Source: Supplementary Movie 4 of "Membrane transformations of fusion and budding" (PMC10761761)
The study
The authors review live super-resolution (STED) imaging of exocytosis and endocytosis, mainly in bovine adrenal chromaffin cells in primary culture, where a 1-s depolarization through a whole-cell patch pipette triggers vesicle fusion and retrieval.

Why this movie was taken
It is an example of what happens at one site of vesicle fusion. Side view (XZ plane) of the plasma membrane at the cell bottom, with a thin layer of bath solution and the coverslip (not visible) below it. Green: PH-G, a fluorescent PH domain that binds PtdIns(4,5)P2 on the cytosol-facing leaflet of the plasma membrane and can diffuse into a connected vesicle membrane. Red: Atto 532 (A532), a cell-impermeable dye in the bath, which enters a vesicle only through an open pore. The panels appear stacked: green, red, and the two superimposed at the bottom (stated). Frame width 1 µm; played at real time; 32 frames, frame interval and time relative to depolarization not stated.

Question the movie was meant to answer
How do the membrane outline and the bath dye at this site change over time, in shape, size and brightness?

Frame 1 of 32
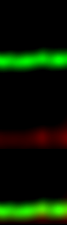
A chromaffin cell stores catecholamines in dense-core vesicles, typically about 300 nm across, docked beneath its plasma membrane. Depolarization opens calcium channels, and the calcium entry drives SNARE-mediated fusion. The pore that forms joins the vesicle lumen to the bath, making an Ω-shaped profile. From other work in these cells, that profile may stay open, close its pore, shrink into the surface or change size. The two probes test different parts of this. PH-G reports PtdIns(4,5)P2 on the cytosolic leaflet and can spread onto the vesicle only through continuous membrane, while A532 reports bath fluid and fills the lumen only through a pore wide enough to pass it.

At this site the membrane is still nearly flat. PH-G forms one unbroken band, with cytosol above and bath below, and its thickness reflects optical blur rather than the bilayer. No PH-G-lined Ω profile rises into the cytosol. The band does bow slightly inward at one point, where A532 is locally a little stronger, so bath fluid probably occupies a shallow dent there. A small, unresolved pit is also possible. A532 also extends somewhat higher at the edge of the field, perhaps from a neighbouring invagination. Any docked vesicle would be invisible, since an unfused one carries neither probe.

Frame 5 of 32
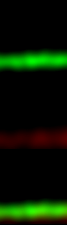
No vesicle has visibly fused at this site yet. The PH-G band stays continuous and nearly flat, and neither PH-G nor A532 reaches into the cytosol as an Ω profile would. The patches of stronger PH-G shift between frames without persisting, so they are probably noise or small fluctuations in the amount of probe and membrane in the focal volume, rather than organised PtdIns(4,5)P2 clusters.

The slight A532 enrichment near the middle recurs throughout, although it is weaker and broader now and the membrane above it bows less. That persistence favours a real shallow dent or small pit holding bath fluid, but it shows no progressive deepening. The A532 that extended higher at the edge in the first frame has receded, which weakens my suggestion of a neighbouring invagination. This stretch therefore serves as a baseline: a fusion-generated profile would need to exceed these small fluctuations in both membrane outline and dye.

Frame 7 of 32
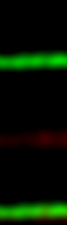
The membrane at this site remains unfused as far as these probes can show: PH-G still forms one nearly flat band, with no Ω profile rising into the cytosol and no A532-filled lumen above it.

One detail is new. PH-G is slightly weaker at a narrow spot in the last two frames, and the local A532 enrichment, which has drifted a few tens of nanometres sideways, now sits at that spot. A pit or narrow opening filled with bath fluid could produce this pairing, because it would replace some PH-G-bearing membrane in the focal volume with dye. The dip is shallow, however, and A532 there is fading rather than rising, so chance alignment of noise remains plausible. Dye entering a newly fused vesicle should instead brighten and extend upward.

Both probes weaken across the field, A532 by about a third and PH-G by about a tenth since frame 5. Bath dye is continually replaced from a large reservoir, so bleaching explains its loss poorly. A small focus shift, or a thinner fluid layer beneath the cell, is more likely than a local membrane event.

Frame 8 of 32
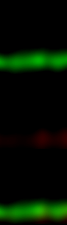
The membrane here still shows no fused vesicle: PH-G remains a single continuous band, with no Ω profile rising into the cytosol, and A532 has not brightened as it would if bath dye were filling a newly opened lumen.

The narrow PH-G dip is somewhat clearer, and the band's bath-facing edge curves slightly inward there, as a shallow dent would. The A532 enrichment looks more compact, mainly because dye around it has dimmed. However, its peak now lies beside the dip, toward the stronger PH-G, rather than on it. That weakens the pairing I noted last time, although a small tilted pit or one partly outside the imaging plane could still give such an offset.

A532 again reaches higher at the field's edge, so a neighbouring dent is possible again, but its coming and going also fits fluctuation. PH-G is weaker along the whole band, by about a quarter, and A532 in the bath falls further still. A joint loss argues against local depletion of PtdIns(4,5)P2, and also against PH-G bleaching alone, so a focus shift is the likeliest reason.

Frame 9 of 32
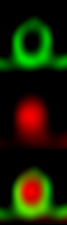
A dense-core vesicle has now probably fused here, and its membrane and lumen have both joined the cell surface within one frame interval. PH-G outlines an Ω-like profile roughly 0.45 µm across between its walls, and A532 fills the lumen inside. Its abrupt, near-full-size appearance fits fusion of a preformed vesicle better than gradual growth of an endocytic pit, although an open profile drifting into the imaging plane cannot be excluded.

A532 must have entered through a pore, yet PH-G looks continuous across the base. The pore is therefore probably too narrow to resolve, or out of plane; it could even have closed already. PH-G is strongest at the base and sides and weaker at the apex, as incomplete spread of PtdIns(4,5)P2 and probe from the plasma membrane could produce, though optical sampling may contribute.

The earlier dent lay nearly 0.2 µm to one side of this vesicle's centre, so I would no longer treat it as a likely precursor.

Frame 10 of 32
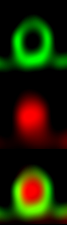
The fused vesicle is holding its Ω-like profile rather than flattening into the plasma membrane. Its width and height are nearly unchanged, while its apex is rounder and PH-G still lines it from base to top. Persistence into a second frame makes a single-frame artefact unlikely.

PH-G has strengthened along the sides and base, though not clearly in the flanking plasma membrane, so PtdIns(4,5)P2 and its probe are probably still spreading onto the vesicle through continuous membrane. The still weaker apex fits that route, but better centring of the vesicle in the imaging plane could also brighten it.

A532 in the lumen is slightly brighter and extends a little higher. A small dye should equilibrate through an open pore very quickly, so this modest rise may reflect focus as much as further filling. Still, a sealed vesicle would tend to lose A532 to bleaching, so the lack of fading leans toward an open pore, even though PH-G shows no resolved gap at the base.

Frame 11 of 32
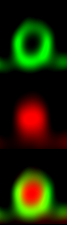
The fused vesicle is still holding its Ω-like profile, with no flattening into the plasma membrane and no clear pore closure. Its outer width is essentially unchanged, and PH-G still lines it most strongly at the sides and base. The apex remains weaker, so this frame adds no clear evidence that PtdIns(4,5)P2 and its probe are spreading further upward.

The vesicle's top and the A532 peak both sit roughly 30–40 nm closer to the plasma membrane, and the PH-G-poor lumen looks narrower and slightly tilted. This could be the start of shrinkage, perhaps as membrane tension or cortical actin acts on the profile, but it is small enough to be a focus shift or reshaping noise. Shrinkage would need to continue and reduce the outer width too.

A532 stays about as bright, compatible with continued exchange through an unresolved open pore. A sealed vesicle that has not yet bleached would look the same, however, so pore state remains undecided.

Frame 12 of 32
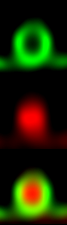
The fused vesicle is holding its Ω-like profile, with at most a slight continuation of the shrinkage suggested last time. Its top and sides have drawn in by only about 10–20 nm, within the flicker between frames, so neither shrinkage nor flattening is established. The lumen's tilt has gone, which suggests it was small reshaping or noise.

PH-G now rises faintly inside the lumen. The probe binds the cytosolic leaflet and cannot enter the lumen itself, so this is probably blur from walls lying closer together or from membrane just out of plane. PH-G is also stronger in the flanking plasma membrane, joining more visibly to the vesicle's base. That supports attachment to the cell surface, though a closely apposed sealed vesicle could look similar.

A532 in the lumen is nearly as bright and only marginally narrower. With no clear dye loss, bleaching behind a closed pore has no support yet, but pore state stays undecided.

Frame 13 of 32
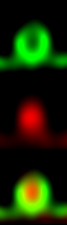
The fused vesicle now appears to be shrinking while keeping its Ω-like profile. Its PH-G-lined side walls are roughly 40–50 nm closer together than one frame ago, and the lumen between them is narrower. The apex has barely dropped, so the change is mainly in width. This is the clearest narrowing so far and strengthens the shrinkage I had left unproven, although it still needs to persist.

The A532 spot has also narrowed, by about 50 nm, and the dye above the membrane has fallen by nearly a quarter in total, although its peak is only slightly dimmer. That is expected if the vesicle expels bath fluid through an open pore while its membrane moves into the plasma membrane. In related work on these cells, actin-dependent membrane tension drives such shrinkage [PMC5013665]; here that is only a guess. Bleaching behind a closed pore could dim A532 but would not draw the walls together.

PH-G is thicker at the base and fills in more of the lumen, probably because blurred walls increasingly overlap. A vesicle sliding partly out of the imaging plane could produce the same narrowing and infill, so pore state remains open.

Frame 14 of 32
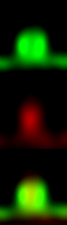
The fused vesicle is now shrinking clearly, in height as well as width, while still standing above the plasma membrane as an Ω-like profile. Its PH-G-lined walls have drawn together by roughly 130 nm and its apex has dropped by about 80–90 nm, well beyond earlier flicker. The PH-G-poor lumen is reduced to a faint vertical slit.

A532 is much reduced: its total above the membrane falls by about 40% and its spot is roughly 60 nm narrower, as expected if bath fluid leaves through an open pore while vesicle membrane passes into the plasma membrane. Its spot has not dropped with the apex, however, so dye now appears above the PH-G outline; sequential acquisition or unequal blur between channels probably explains that.

PH-G has also weakened across the base, the reverse of last frame's thickening, while A532 below the lumen remains continuous with the bath. That would suit an open or widening pore, but no gap is resolved. The vesicle sliding out of plane could still contribute, though two successive frames of narrowing favour real shrinkage.

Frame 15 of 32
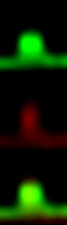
The fused vesicle is still shrinking, for a third successive frame. Its outer width falls by roughly 80–100 nm and its apex drops about 40 nm, while it remains attached above the plasma membrane. The slit between its walls has vanished and PH-G now forms one solid core. Because the probe stays on the cytosolic leaflet, this probably means the lumen has become too narrow to resolve.

A532 in the lumen is clearly dimmer and narrower, whereas dye in the bath below has not faded with it. That argues against general bleaching. Losing volume this quickly requires an exit for fluid, so an open pore is now the better reading, although PH-G still shows no gap at the base. The top of the A532 signal has come down too, which eases the mismatch I noted before, though its peak has barely moved.

Sliding out of plane remains possible: a section grazing the vesicle's side would also look small, filled with PH-G and poor in dye.

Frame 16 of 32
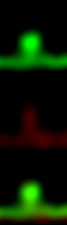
The fused vesicle is still shrinking, now almost entirely in width. Its outer width falls by about 40–50 nm near the top and by about 80–90 nm lower down, where narrowing is nearly as fast as last frame, while its apex drops by perhaps 15 nm. The intense PH-G core has contracted into a small head, joined to the plasma membrane by a dimmer PH-G stalk of similar width. That shape keeps the vesicle's membrane continuous with the cell surface as far as can be resolved, and fits a small Ω-like profile whose lumen and neck are both below resolution.

A532 in the lumen has dropped again, its total above the membrane by about half, to about the level of the bath dye or below. This is consistent with fluid leaving through an open pore as the lumen closes down. Bath dye has strengthened slightly beside the base. Expelled fluid should carry about the same dye concentration as the bath, so this is more likely fluctuation or a shallow dent there. Narrowing at the neck towards closure, or drift out of plane, remains possible.

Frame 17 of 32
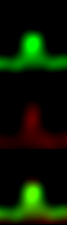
Shrinkage of the fused vesicle has nearly stalled, leaving a small, narrow profile still attached to the plasma membrane. Its outer width and apex height fall by no more than about 30 and 20 nm, close to flicker. The intense PH-G core extends further down toward the base, so the head-and-stalk shape has become more column-like. That weakens any suggestion of a neck narrowing towards closure.

A532 in the vesicle has partly recovered and again exceeds the bath dye, so last frame's low value was probably partly fluctuation rather than steady emptying. A sealed vesicle cannot gain dye, so a real rise would favour an open pore, but PH-G in the core strengthens too, and better centring in the imaging plane could brighten both.

The plasma membrane's bath-facing edge now arches inward beneath the vesicle, with weaker PH-G and A532 reaching into the arch. This probably reflects a widening mouth at the base, though no gap is resolved.

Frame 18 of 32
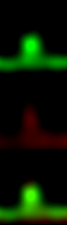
The small vesicle remnant has resumed shrinking after last frame's near stall. Its PH-G outline is about 30 nm narrower along most of its height and more than that near the top, while its apex drops by only about 15–30 nm. PH-G above the plasma membrane falls by roughly a fifth, and the intense core is smaller and rounder. Its sideways shift of about 20 nm is within the flicker seen here. The loss per frame is smaller than during the fast collapse, but the pause lasted only one frame.

A532 in the vesicle has dimmed again, by about 40% in total, so last frame's recovery did not last and is poor evidence for refilling. The remaining dye grades smoothly into the bath dye at the base, compatible with a narrow lumen still open to the outside, although blur could bridge a closed neck. Loss of outline and dye together fits shrinkage better than dye bleaching behind a closed pore.

The inward arch beneath the vesicle is shallower, so the widening mouth I proposed has lost support; it was probably transient reshaping or noise. PH-G still joins the vesicle to the flanking plasma membrane, with no sign of detachment.

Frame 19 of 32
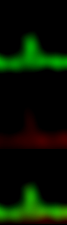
The vesicle remnant keeps shrinking, and faster than in the last two frames. PH-G above the plasma membrane falls by about half. Its outline narrows by roughly 40–50 nm at half brightness while its apex drops only about 20 nm, leaving a slender projection that widens into the plasma membrane. The intense PH-G core has faded to about the level of the flanking membrane, which has not dimmed and may be slightly stronger. This suggests less vesicle membrane in the focal volume rather than general bleaching, as expected if membrane is passing into the cell surface.

A532 in the vesicle has fallen well below the bath dye, so its lumen probably holds very little fluid within the resolved volume. Losing both probes together fits shrinkage through an open pore better than selective A532 bleaching behind a closed one. Sliding out of plane could also dim both, however, and the nearly unchanged height keeps that possible. PH-G still joins the vesicle to the plasma membrane without visible detachment.

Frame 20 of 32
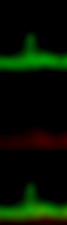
The vesicle remnant has lost about half of its remaining detectable membrane and essentially all its resolvable lumen, leaving a thin, faint PH-G projection on the plasma membrane. The loss is mostly fading: its outline narrows by only about 20–40 nm at half brightness, to roughly 0.14 µm across. PH-G in the plasma membrane beneath stays strong, so bleaching is unlikely. A532 within the projection is now near background, as expected if the lumen has emptied through an open pore while membrane passes into the cell surface.

The apex has not dropped, however. Shrinkage alone should lower it too, so the remnant may be drawn into a narrow tubule, perhaps held by cortical actin, or be sliding out of plane; the latter has gained weight, because fading at nearly constant height and width is what leaving the section would look like. PH-G shows no detachment.

Roughly 0.15 µm to one side, the plasma membrane bows inward with A532 beneath it. This is probably a shallow dent resembling those at baseline, rather than dye released from the vesicle, which would disperse quickly.

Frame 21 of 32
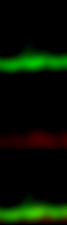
The vesicle remnant has now almost merged with the cell surface. The slender PH-G projection has collapsed to a very faint, low mound, and its detectable tip has dropped by roughly 140–150 nm in one frame interval. This supplies the height loss missing last time, so shrinkage into the plasma membrane regains weight, and a held tubule, if there was one, did not last. A faint projection sliding out of plane would also seem to shorten, so the drop does not exclude that.

PH-G strengthens in the plasma membrane beneath and just beside the remnant, where arriving vesicle membrane could add to the signal. The flanks brighten too, however, so focus or general fluctuation probably contributes. No separate PH-G spot is left in the cytosol, giving no support for pinching off.

A532 shows no vesicle lumen. Its enrichment beside the remnant persists and is slightly stronger, compatible with a shallow bath-filled dent.

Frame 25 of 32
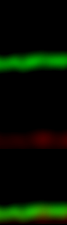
The vesicle has now finished merging with the cell surface, as far as this section shows. Its last faint PH-G mound dropped by roughly 50–60 nm in the first frame of this interval, was essentially gone by the second and has not returned. PH-G again forms one continuous, nearly flat band. Through the event the profile's base narrowed with its body, from about 0.45 to 0.2 µm, rather than widening, which fits shrinkage of an Ω-like profile better than collapse by dilation of the pore. Pore dilation below STED resolution cannot be ruled out [PMC5013665], nor can a vesicle leaving the imaging plane.

The stronger PH-G beneath the remnant has evened out to about the level of the flanks, as lateral spread of added membrane and probe would allow, though ordinary fluctuation could do the same.

A532 remains enriched roughly 0.15 µm to one side, and for three frames weaker PH-G has roughly coincided with it. That pairing favours a small bath-filled dent or pit, but it is not deepening, so new endocytosis is unsupported.

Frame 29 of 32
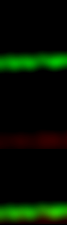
The plasma membrane has stayed merged and nearly flat, with no sign that the vesicle is re-forming, that another has fused or that a pit is being retrieved. PH-G remains one continuous band. Its cytosol-facing edge swelled inward by only 10–20 nm to one side of the fusion site for two frames and then settled, within ordinary flicker. A stronger PH-G patch near the former fusion site lasted two frames and then evened out, without any A532-filled profile, so it probably reflects fluctuation rather than vesicle membrane returning.

The neighbouring dent now looks less secure than I suggested. Its A532 enrichment persisted for two more frames, then faded and broadened as PH-G became more even. PH-G is now weak again there, and its bath-facing edge notches inward, but the dim dye peak lies roughly 0.1 µm away. A shallow, changing undulation fits better than a stable endocytic pit, which should keep both signals paired and deepen.

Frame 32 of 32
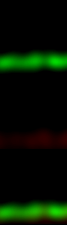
The plasma membrane ends the movie merged and nearly flat, with no vesicle re-forming and no new Ω profile in the PH-G band. To one side of the fusion site, however, a small bath-filled dent has probably reappeared or persisted. A532 became compact and brighter beneath an inward arch of the membrane's bath-facing edge, then dimmed in the last frame while reaching only 10–20 nm higher. PH-G is now weaker at that same spot. This renewed pairing makes the dent more credible than my last note allowed, but its fading dye and shallow depth give no evidence of an endocytic pit maturing.

Over the whole record, the vesicle appeared abruptly, held its Ω shape for about four frames, then narrowed and lowered until its membrane joined the cell surface. Shrink fusion, probably with the pore open, fits best. In chromaffin cells, such shrinkage has been attributed to membrane tension, which this movie does not test, and departure from the imaging plane remains the main alternative.

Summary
A chromaffin cell releases catecholamines when calcium-triggered, SNARE-mediated fusion joins a dense-core vesicle to its plasma membrane. PtdIns(4,5)P2 and its PH-G probe can then spread onto the vesicle, while A532 enters through the pore. Times are frame numbers because the interval is not stated.

In frames 1–8 the membrane was nearly flat. At frame 9 an Ω-like profile about 0.45 µm across appeared, lined by PH-G and filled with A532, so a preformed vesicle had probably fused. It held its size through frames 10–12. From 13 to 16 its walls drew together, its apex dropped and its lumenal A532 fell. By 15 the lumen was too narrow to resolve. Shrinkage paused at 17, resumed at 18, left a slender projection in 19–20, and that collapsed in 21. By frames 22–25 the membrane was flat again, and it stayed so to 32. Membrane and fluid together probably returned to the cell surface by shrink fusion.

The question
The membrane outline changed from flat (1–8) to a large, PH-G-lined Ω-like profile (9–12), which narrowed and lowered (13–21) until flat (25–32). A532 filled the profile at 9, brightened by about a fifth at 10, then narrowed and dimmed with it, apart from a brief recovery at 17, and was near background by 20. PH-G lined the walls, merged into a solid core at 15, then faded as the profile shrank. The display is saturated where A532 (10–12) and PH-G (10–18) are strongest, so small brightness changes there may be hidden.

The movie answers clearly for shape, size and brightness, but only partly for mechanism. The base narrowed with the body, from about 0.45 to 0.2 µm, which favours shrinking over flattening by pore dilation. Outline and dye also fell together. In the companion close-fusion movie, by contrast, A532 falls by half within about six frames while the PH-G outline persists. No pore was resolved, and departure from the imaging plane remains possible.

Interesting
1. The vesicle lost width more steadily than height, leaving a slender projection (19–20) before its abrupt collapse. Cortical actin may have held the apex while tension drew membrane out; related work proposes that osmotic squeeze and actin-based membrane tension together drive shrinkage [PMC9444071]. Confidence is low, because sliding out of plane looks similar and height is less well resolved than width. Volumetric STED with actin labelled or disrupted, and with tension altered osmotically, could test this.

2. PH-G in the flanking membrane dipped in frames 9–11 while PH-G built up on the vesicle, then recovered by 12–13, before most of the shrinkage. The vesicle might briefly draw on local PtdIns(4,5)P2 or probe. Confidence is very low, because A532 in the bath at one flank was also low in 8–11 and recovered at 12, which points to focus. Averaging many aligned events alongside a general membrane marker would separate lipid change from membrane area and focus.

3. A532 enrichment recurred 0.15–0.2 µm from the fusion site before, during and after fusion (1, 19, 32). A long-lived shallow dent could mark a site for membrane retrieval. Confidence is low to moderate for the dent, and very low for that role. Longer recordings with labelled clathrin or dynamin could test it.

